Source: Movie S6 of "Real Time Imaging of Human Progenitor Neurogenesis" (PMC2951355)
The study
The authors use time-lapse imaging and immunostaining to follow human neural progenitor cells (hNPCs), derived from fetal cortex and grown for 20 or more weeks in culture, after growth factors are withdrawn. They ask how individual cells behave and what they give rise to.

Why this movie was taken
It belongs to the whole-neurosphere series, in which cell-cell contact is kept, unlike in dissociated cultures. Lentivirus-GFP hNPCs were mixed 1:500 with unlabelled, passage-matched hNPCs so that single cells could be seen. Spheres were plated on poly-L-lysine and laminin without growth factors. The signal is GFP fluorescence, shown in grey; it fills the labelled cells and reports no particular cell type. Most cells are unlabelled and not visible. Single panel. Images were acquired every 3 min for 2 or more days; the time step between movie frames is not stated. No clock or scale bar is visible in the first and last frames.

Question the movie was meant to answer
How do the shape, size, position and number of labelled cells change over time, and what do any descendants look like?

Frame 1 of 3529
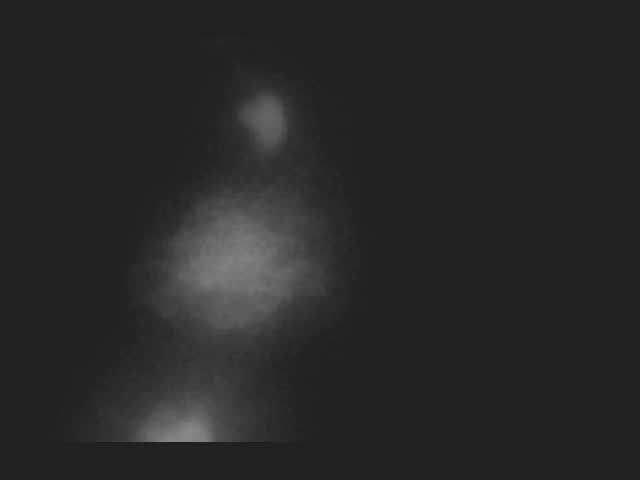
A human neurosphere is a packed community of fetal cortical progenitors, held together by cell-cell contact and, in culture, usually kept dividing by mitogens such as EGF and FGF2. Plating without growth factors removes that drive, while laminin offers a surface that progenitors can grip through integrins. In similar cultures, cells then spread and migrate outward, and some divide a few more times before becoming neurons or glia. Neighbours in an intact sphere can still exchange contact signals such as Notch, which helps maintain progenitors, so this experiment asks how individual cells behave when those contacts are kept. Because labelled cells were mixed at 1:500, GFP picks out a few cells and their descendants, but says nothing about fate.

At the start, one labelled cell, or possibly a tight pair, forms a compact, slightly lobed body with no clear process, so it shows no sign yet of migratory or neuronal polarity. Next to it, a much broader, hazy glow probably comes from one or more labelled cells deeper in the sphere, blurred by defocus and scatter, so its width is not cell size. A third, brighter source is cut off by the field edge. The unlabelled neighbours are invisible, and a starting cell count remains uncertain.

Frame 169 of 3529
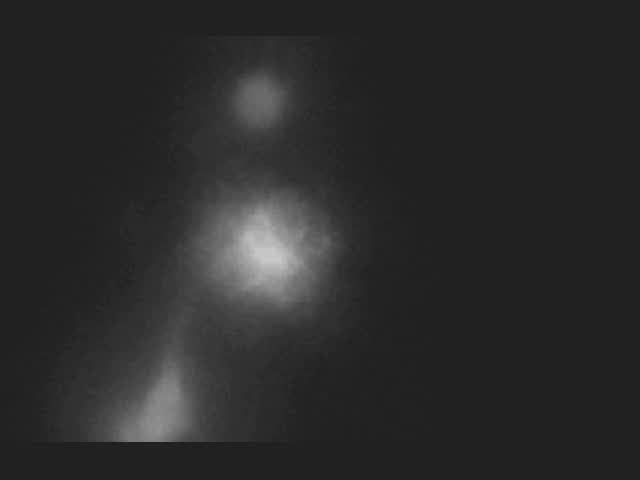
The labelled cells are reshaping and shifting within the sphere, with no division visible. The authors call the small upper cell multipolar, which favours one cell over the tight pair I considered. Its side lobe is withdrawn early, and the body turns and ends nearly round, slightly farther from its starting place. Multipolar progenitors typically extend and retract short processes as they sample their surroundings, but none is resolved here. The final rounding could be pre-mitotic, or simply the cell leaving focus.

The cell at the field edge gradually brings a tapered body into view, with a process pointing into the field. It is therefore polarised, probably through aligned microtubules and actin at the tip, though whether it is growing, migrating or being carried is unclear. The central glow tightens and brightens, most clearly later, probably because labelled cells are nearing focus as the sphere settles and spreads on laminin; more GFP need not be involved. All three sources shift the same general way, so some movement may be shared sphere or stage motion.

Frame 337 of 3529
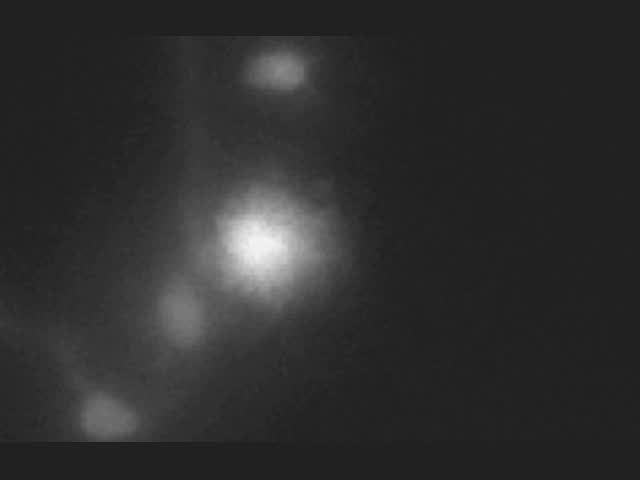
The group at the field edge now resolves into two labelled cells, one of which moves toward the central cluster while the other stays near the edge. The tapered body first lengthens and thins, and by about the middle of the interval two bodies are separate. This could be a division, but no rounded mitotic cell or cleavage is seen and part of the group began outside the field, so two overlapping cells drawing apart is just as possible. My earlier reading of a single polarised cell is therefore uncertain.

The inner cell travels quickly at first, then slows and becomes a short oval. Its tapered front shortens, but from about mid-interval a faint fibre runs on from this cell, past the cluster, to the upper field edge. It probably still has a long leading process, mostly out of focus, that has not been withdrawn. The outer cell shows a faint process pointing away from the cluster. Because neighbours and cluster barely follow, this looks more like active migration than shared drift.

The upper cell moves slightly outward and changes from round to oval without visibly dividing, which weakens the pre-mitotic idea. The cluster brightens, but its cells remain unresolved.

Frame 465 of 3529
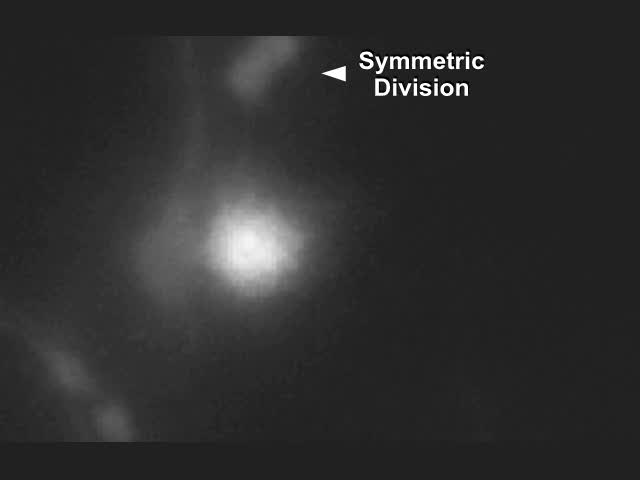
Two labelled progenitors divide in close succession, so withdrawing growth factors has not yet stopped the cell cycle. The cell near the lower field edge gives the clearest sequence: its tapered body rounds up, as cortical actomyosin stiffens the cell to make room for the spindle, then abruptly becomes two similar bodies. The daughters draw apart and lengthen along the line of the parent's faint process. That trace stays visible during rounding, so the process may persist through mitosis, as the basal fibre of radial glia can, though another labelled cell's fibre could explain it.

The upper cell rounds and enlarges, then gives way to an elongated diagonal pair that the authors call a symmetric division. The daughters overlap at the field edge, and symmetry here describes form, not proven fate. I discounted mitosis in this cell too soon.

The inner migrating cell fades into a broad haze beside the bright cluster, probably by moving out of focus.

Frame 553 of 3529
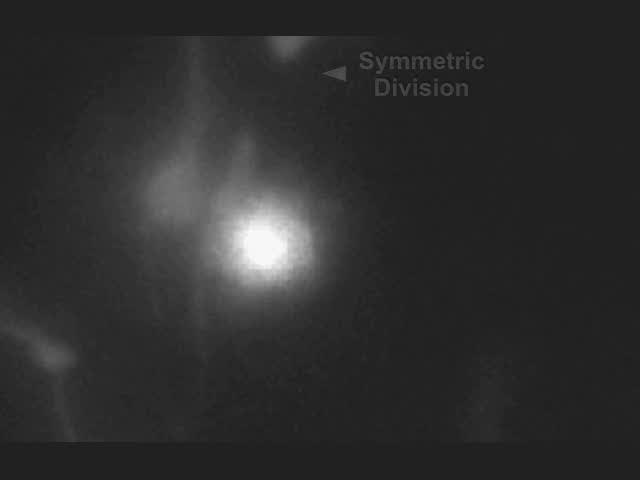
The daughters of both divisions now part and behave differently, so sisters that look alike at birth need not act alike. In the upper pair, the outer daughter stays compact and slips partly beyond the field, while its sister soon sends a process toward the bright cluster. That sister's body then thins into a club whose outer end draws inward, as if the cell were translocating along its process; a faint swelling beside the cluster may be its soma. Dynein and actomyosin often drive such movement, but neither is seen here, and fate remains unknown.

In the lower pair, one daughter leaves the field. The other keeps thin processes on opposite sides, making it bipolar, though one may be a link trailing toward its sister.

The hazy cell beside the cluster sharpens and moves toward the upper pair along a long process, which supports defocus rather than loss of GFP. A fainter fibre behind it could be its trailing process or another cell's.

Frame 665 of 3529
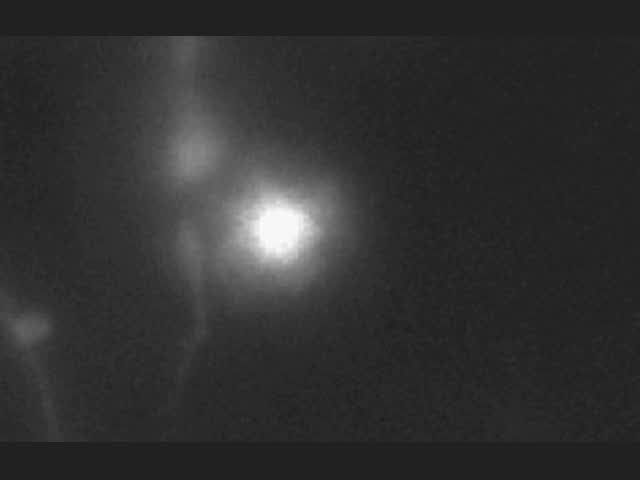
A labelled cell beside the bright cluster now advances along its process in steps. Its soma pauses as an irregular swelling at the base of the process, then moves into it and becomes a smooth oval. That stop-and-go pattern resembles nucleokinesis, in which microtubule motors and actomyosin move the nucleus into a leading process. The cluster shifts a little at the same time, so part of the step may be shared motion.

A second, fainter body separates from the cluster's glare just behind this cell, carrying a thin, bent fibre that points away from it. The fibre I suggested might be the first cell's trailing process therefore more likely belongs to this one. It could be the club-shaped daughter, whose process disappeared into the glare early on, having passed the cluster, but a cluster cell emerging is equally possible.

The compact upper daughter leaves the field. The lower daughter shifts toward the field edge as a short, still bipolar cell. No new division is visible.

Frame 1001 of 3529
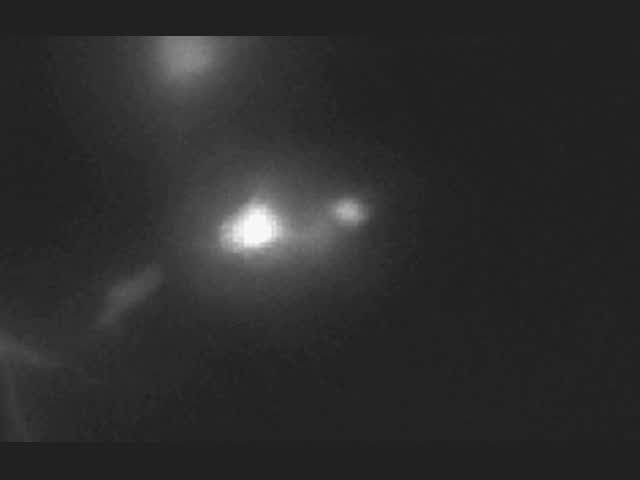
A labelled cell gives up one polarity and builds another. The faint body beside the cluster loses its bent fibre, shortens into a compact, slightly angular cell, then stretches along a new diagonal axis. It first edges toward the cluster, trailing a long fibre, then ends as a spindle farther out along that fibre's course. Probably its microtubules and centrosome reorient so that the former rear can lead. The authors label it "multipolar daughter", which favours my club-shaped daughter over an emerging cluster cell, although the phrase could describe form or parentage; separate processes are barely resolved.

The bright cluster tightens and extends a short process. Late on, its brightest body contorts quickly into a curved, two-armed shape, and the far arm narrows into a much smaller bright body, still joined by a faint bridge. The small body therefore most likely comes from this cell, as a pinched-off fragment or a swollen process, and not from an emerging neighbour. No mitotic rounding comes first and the two parts are very unequal, so ordinary division is unlikely.

The stepwise migrating cell continues outward to the field edge. The lower daughter's soma leaves, while fibres, some newly crossing, remain at that edge.

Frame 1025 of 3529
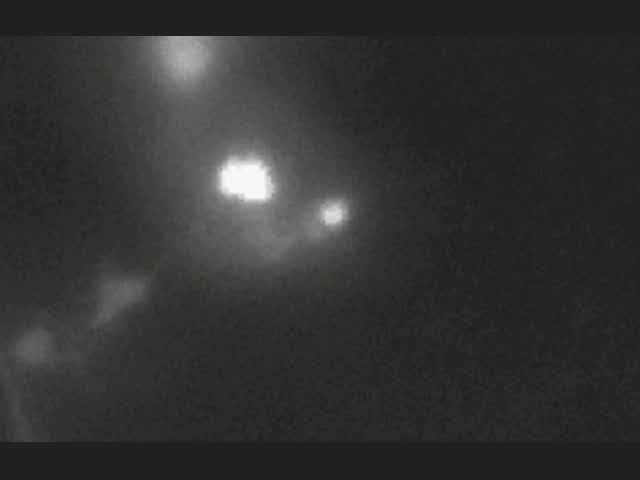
The brightest labelled body now lurches away from the small body it had been joined to, leaving part of the old cluster's glow behind. It elongates toward the upper cell and travels that way quickly over the first half, then slows, turns and ends broad and slightly lobed. Because the smaller body and the other cells barely follow, this is not shared drift. Active migration driven by actomyosin could explain it, but so could a contracting cell that has lost a foothold: its outline changes within a few frames, without the steady leading process seen in its migrating neighbours. The fainter material left behind is either another defocused cell or trailing processes.

The bridge to the smaller body persists but bends into an arc, as a flexible strand of cell left behind would, in keeping with the small body having been drawn from this cell.

A labelled soma enters at the side edge, beside the fibres already crossing there, probably translocating into its process, and may be the lower daughter returning where it left. The multipolar daughter broadens into a triangle while staying nearly in place, so its spindle form was short-lived.

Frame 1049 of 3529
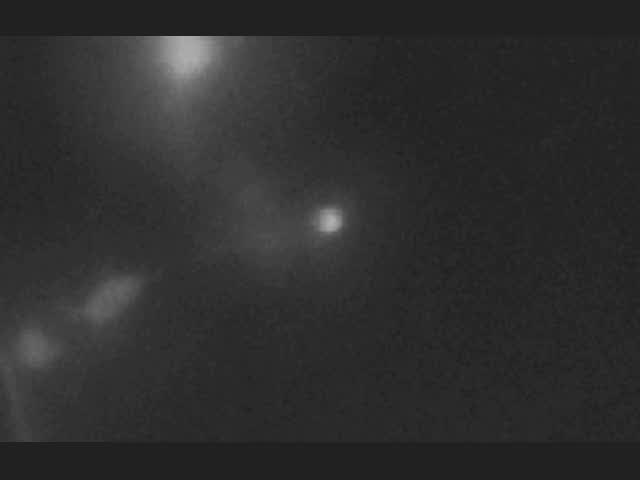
The brightest labelled cell most probably dies. It loses its lobes and rounds into a smooth sphere without measurably swelling, dims as it leaves saturation, then vanishes within a few frames. Its neighbours stay visible, so the illumination did not fail. That order fits rupture of the membrane with escape of soluble GFP, as in necrosis or late apoptosis; growth-factor withdrawal could contribute, though nothing here reports the cause. Rounding alone could be mitotic, but no cleavage or daughters follow. Sudden detachment from the sphere remains possible, while gradual defocus should have left a broad haze like that seen earlier. The lobes I considered as two overlapping cells were more likely one cell's irregular surface, perhaps blebs.

The small round body persists, slightly dimmer, so it is sealed off enough to keep its GFP; having been joined to this cell, it is most likely a fragment of it. The arc toward it fades to faint haze. The multipolar daughter narrows again into a spindle, then thickens to an oval, remaining intact nearby.

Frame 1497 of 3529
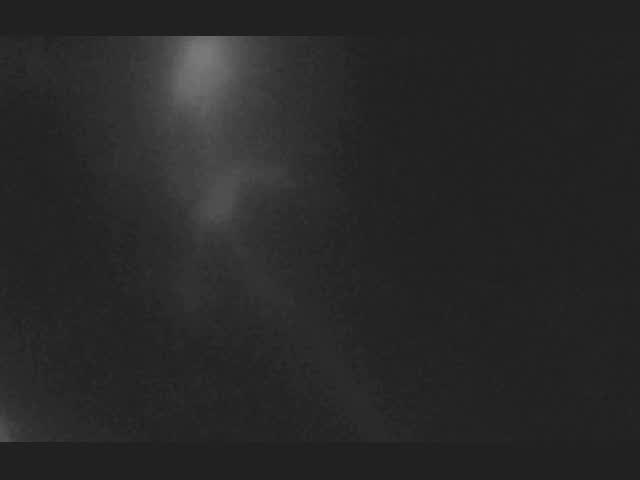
The multipolar daughter survives its neighbour's death and migrates inward, alternating between a polarised and a branched form. It first narrows into a spindle with a process at each end, then its soma moves to where the leading tip had been and becomes triangular, a long fibre trailing behind. That sequence suggests nucleokinesis followed by renewed sampling. It then edges back slightly, sends a broad process in a new direction and advances along it, ending near the upper cell with a side branch.

Meanwhile a faint, wide process grows out past this daughter until it reaches the lower edge; its broad, forked tip looks like a growth cone. A second, fainter branch then appears beside it. Both lead back toward the upper cell, so they are probably its leading process exploring two routes, although blur hides the join.

The small round body dims and disappears early, as a dying fragment would. A faint round residue lingers where the cell vanished, which favours death in place over detachment. The upper cell moves into the field as both cells fade, probably through defocus or bleaching. No division is visible, and the lower soma leaves.

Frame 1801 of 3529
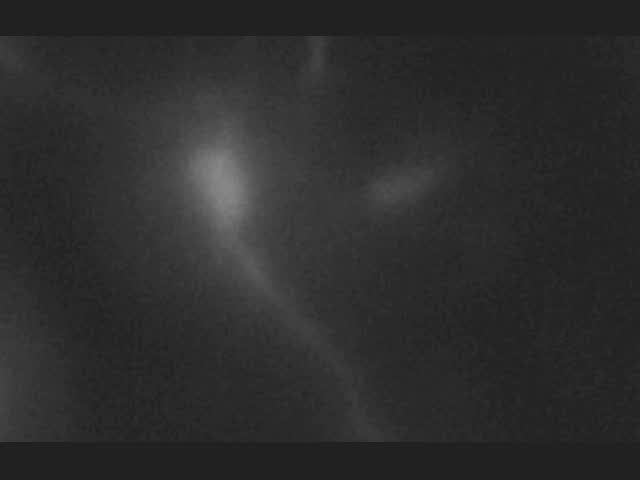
The upper cell settles on one route and moves its soma along it toward the lower field edge. Its leading process begins the interval with two branches; the shorter draws back as a small, swollen tip until it merges with the main shaft, leaving a single track. Migrating cortical interneurons likewise extend and retract leading-process branches to set direction, then move the cell body that way (PMC7642122). The soma barely advances while both branches remain, then moves faster in the second half, while the fibre ahead keeps nearly the same course. The nucleus is probably drawn into an anchored process by dynein and actomyosin, neither visible here. Cell and fibre also brighten and sharpen, which shows that the fibre is this cell's and favours earlier defocus over bleaching.

The multipolar daughter turns into its side branch and leaves its neighbour's path. It jumps sideways, pauses as a small soma behind a long, faint leading process, then jumps again as that process disappears from view. It bends, shortens and finally tilts along a new axis, so its direction is still being revised. A labelled process, of unknown origin, newly enters at the upper edge. No division is visible.

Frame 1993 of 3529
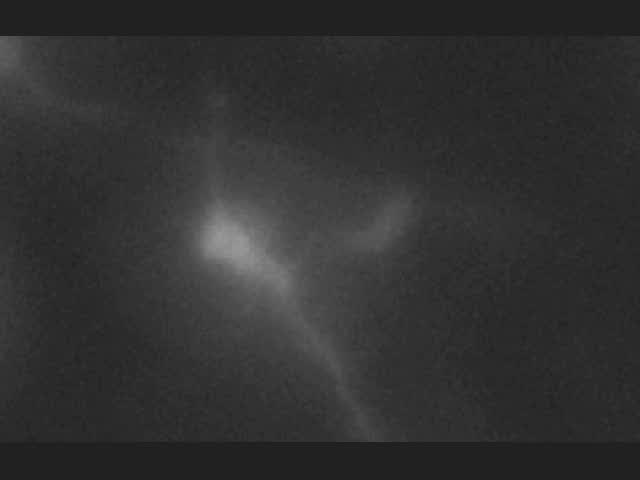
The upper cell keeps drawing its soma toward its long leading process and now begins to enter it. Its soma advances slowly and fairly steadily as a compact oval, then late on the base of the process widens and the body stretches into it. In migrating neurons, such a swelling often precedes nuclear movement, as the centrosome moves ahead and motors pull the nucleus after it; neither is visible here. A thin process with a small tip swelling becomes clearer behind the soma, so the cell is bipolar, though better focus could contribute.

The multipolar daughter still tests directions. It extends a thin process that appears to meet its neighbour's leading fibre, then largely withdraws it. Contact is possible, but the two may only overlap in depth. The cell ends bent, with a blunter extension toward its neighbour, so it has not committed to following that fibre.

The process at the upper edge disappears, while another labelled process near the upper corner grows clearer. No division is visible.

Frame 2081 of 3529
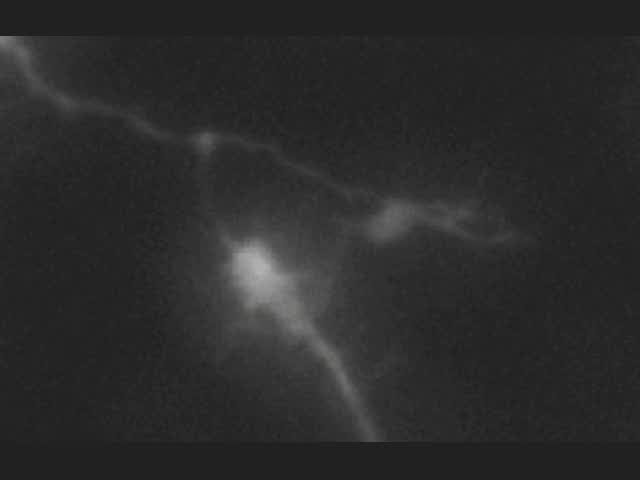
The upper cell completes a small step of somal translocation and draws its rear along. Its soma first stretches into the widened base of the leading process, then gathers into a compact oval farther along it. The small swelling at the trailing tip follows, faster in the second half, so that process shortens. Actomyosin contraction at the rear is the likely cause, though it is not seen here.

The multipolar daughter leans toward its neighbour, then swings back, so it gains no net ground.

Late on, the whole view sharpens at once, which means refocusing rather than sudden outgrowth. It reveals a thin, winding neurite-like fibre running from the upper corner to the multipolar daughter, with fine, branched processes beyond. Faint haze already lay along this course. The fibre may belong to that daughter or to another cell growing past it. It meets the upper cell's trailing tip at the swelling, though contact is unproven. Some of the process withdrawal I reported earlier may therefore have been defocus. No division is visible.

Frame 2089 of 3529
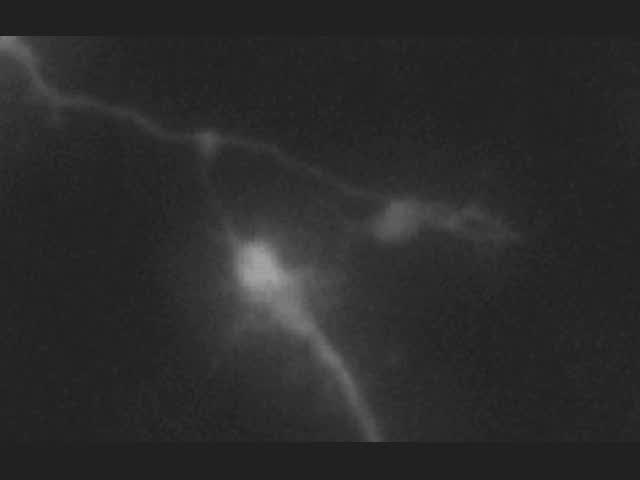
The upper cell appears to be setting up its next step of somal translocation. Its soma barely advances but becomes a more compact, smoother oval, while the base of the leading process ahead of it fills out into a broad cone. As before, this probably means cytoplasm moves forward before the nucleus follows, although the nucleus is not seen and a small focus change could exaggerate the contrast. The leading process keeps its course, as expected of an anchored track.

The winding fibre persists along nearly the same path, so it is a stable structure. Its bend near the upper corner shifts slightly and carries a short, faint spur, perhaps a small side branch. The upper cell's trailing swelling stays where it meets this fibre and looks more triangular, which would fit a tethered tip under tension, but attachment remains unproven.

The multipolar daughter's soma hardly moves. Its fine distal branches blur together, more likely through defocus than retraction. No division is visible.

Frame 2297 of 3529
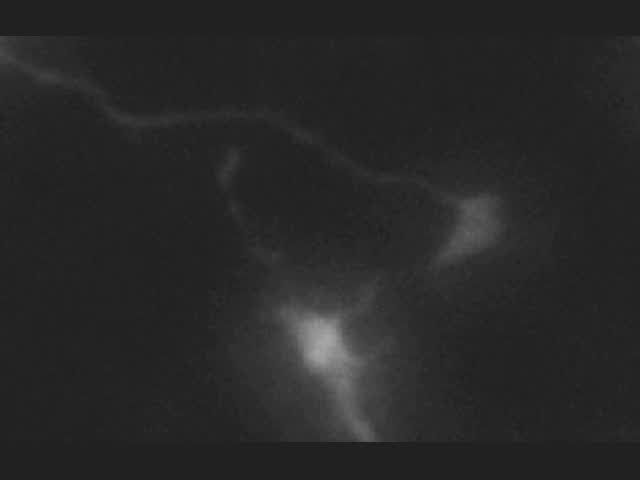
The upper cell completes a clear two-step somal translocation. Its soma first moves into the widened base of the leading process and pauses as a rounded body, while a separate, branched swelling grows ahead of it, joined by a narrow neck. Late on, the rounded body stretches through the neck and merges with the swelling. In migrating interneurons the centrosome enters such a swelling before the cell body follows (PMC7642122). The two bodies briefly resemble daughters, but their merging rules out division and loss of either one.

The trailing tip stays at the winding fibre through the pause, then separates as the soma jumps, which suggests a releasable attachment under tension.

The multipolar daughter's forked process reappears, and its soma moves into it in a similar two-lobed manner. The fork is lost, and a blunt process then points back toward the upper cell, which sends out a side process to meet it. The two tips appear to touch near the end, though they may only overlap in depth. The winding fibre still reaches this daughter, but whether it belongs to the cell or runs past it is unresolved.

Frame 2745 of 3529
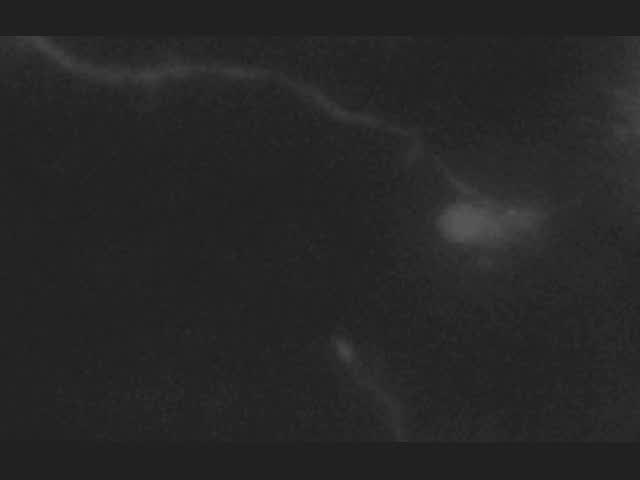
The upper cell makes another two-step somal translocation and leaves past the lower field edge. Its soma first shifts into the broad leading process, becomes two-lobed beside a thin side process, then gathers into one body farther along. The side process that had met the multipolar daughter is withdrawn early, so that contact, if real, was brief. The cell's rear follows with a delay: the bulbous trailing tip creeps while the soma advances, then moves faster after the soma has gone, probably through adhesion release and actomyosin contraction.

The multipolar daughter again fails to commit. It stretches into a spindle along its blunt process, shifts toward its neighbour and compacts, then returns and extends on the opposite side, where fine processes appear.

During that excursion, the winding fibre comes away from the daughter and ends beyond its soma in a swollen, hooked tip like a growth cone, with clear space between the two. The fibre is therefore more likely a neurite of another cell growing past, although a defocused loop could still join them. Later the returning soma overlaps its course again. No division is visible.

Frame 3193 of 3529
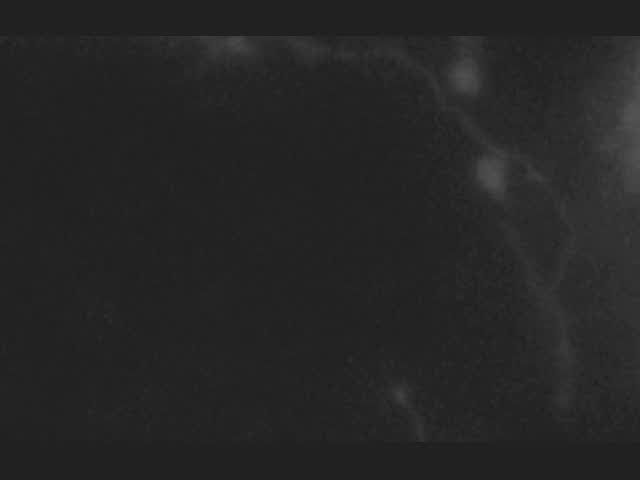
The multipolar daughter divides, so this lineage is still cycling in its second generation, and its earlier neuron-like translocation did not mean it had left the cell cycle. The cell first becomes angular, then withdraws its broad processes and rounds into a compact sphere, as cortical actomyosin typically tightens for mitosis. Two smaller, similar bodies then lie end to end. The authors call the division symmetric and label both daughters "neuroblast", meaning committed neuronal precursors; equal form and GFP alone do not prove that fate.

Both daughters look polarised while still touching, with a process on each outer side. The upper one then moves quickly along the course of its process, while its sister stays near the division site and sends a straight process downward.

The winding fibre persists through mitosis, runs past both daughters as a separate curve and ends in a growth-cone-like tip that reaches farther toward the lower edge, where the lower daughter's process joins it. It is therefore more likely a passing neurite than an inherited process. The departed upper cell's trailing tip creeps onward, then stalls.

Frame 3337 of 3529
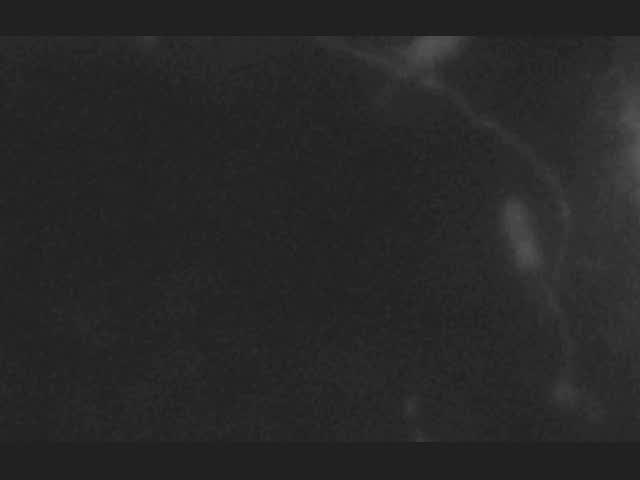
The daughters of the multipolar cell move apart in opposite directions, and the lower one begins somal translocation as a newly born cell. Its soma tapers into a straight leading process, which at first is distinct from the curved winding fibre and joins it only near the tip they share. It advances slowly at first. A swelling then forms ahead of the soma, making it two-lobed, and the lobes merge into an elongated oval whose rear has barely followed. This repeats the swelling-first pattern its neighbour showed, again consistent with a nucleus being drawn forward, although the nucleus is unseen. By then the daughter's own process is short or hidden against the fibre, so the forked tip farther on, which hardly advances, is more likely the passing neurite's growth cone exploring.

The upper daughter quickly reaches the field edge. A labelled body, probably the same cell, then slides along that edge, re-enters broadly and appears to meet the winding fibre; real contact is unproven. The fibre persists as both somata shift, further favouring a passing neurite. The departed cell's trailing tip dims and slips toward the lower edge, perhaps resuming retraction. No division is visible.

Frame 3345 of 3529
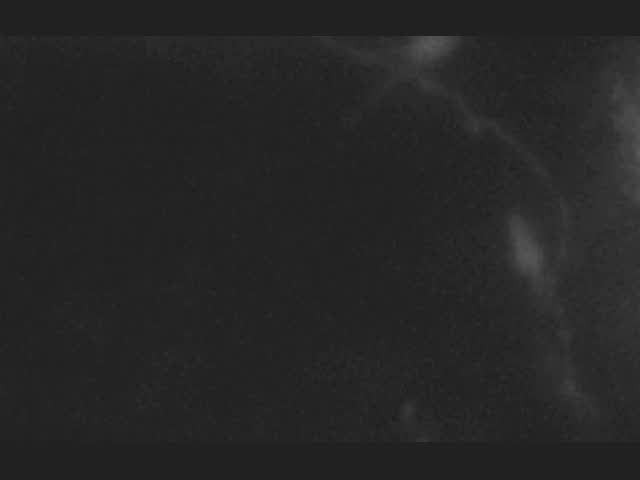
The lower daughter finishes its translocation step by bringing up its rear. The back of its soma narrows and follows while the widest, brightest part settles toward the leading side, so the even oval becomes a spindle. The base of the leading process also fills into a cone, as its neighbour's did before each advance, so the cell is probably moving cytoplasm ahead for another step. Actomyosin contraction behind the nucleus is the likely driver, though neither is visible. The tip beyond, probably the winding neurite's, loses its broad fork and looks slimmer without clearly advancing; growth cones often switch this way between spreading and narrowing, but slight defocus could also do it.

The upper daughter's body stays at the field edge, where a faint process now reaches inward across the winding fibre. It may be that daughter's new branch or one of the fibre's own, since they overlap. The fibre holds its course with a small bend or spur, and the departed cell's trailing tip barely moves. No division is visible.

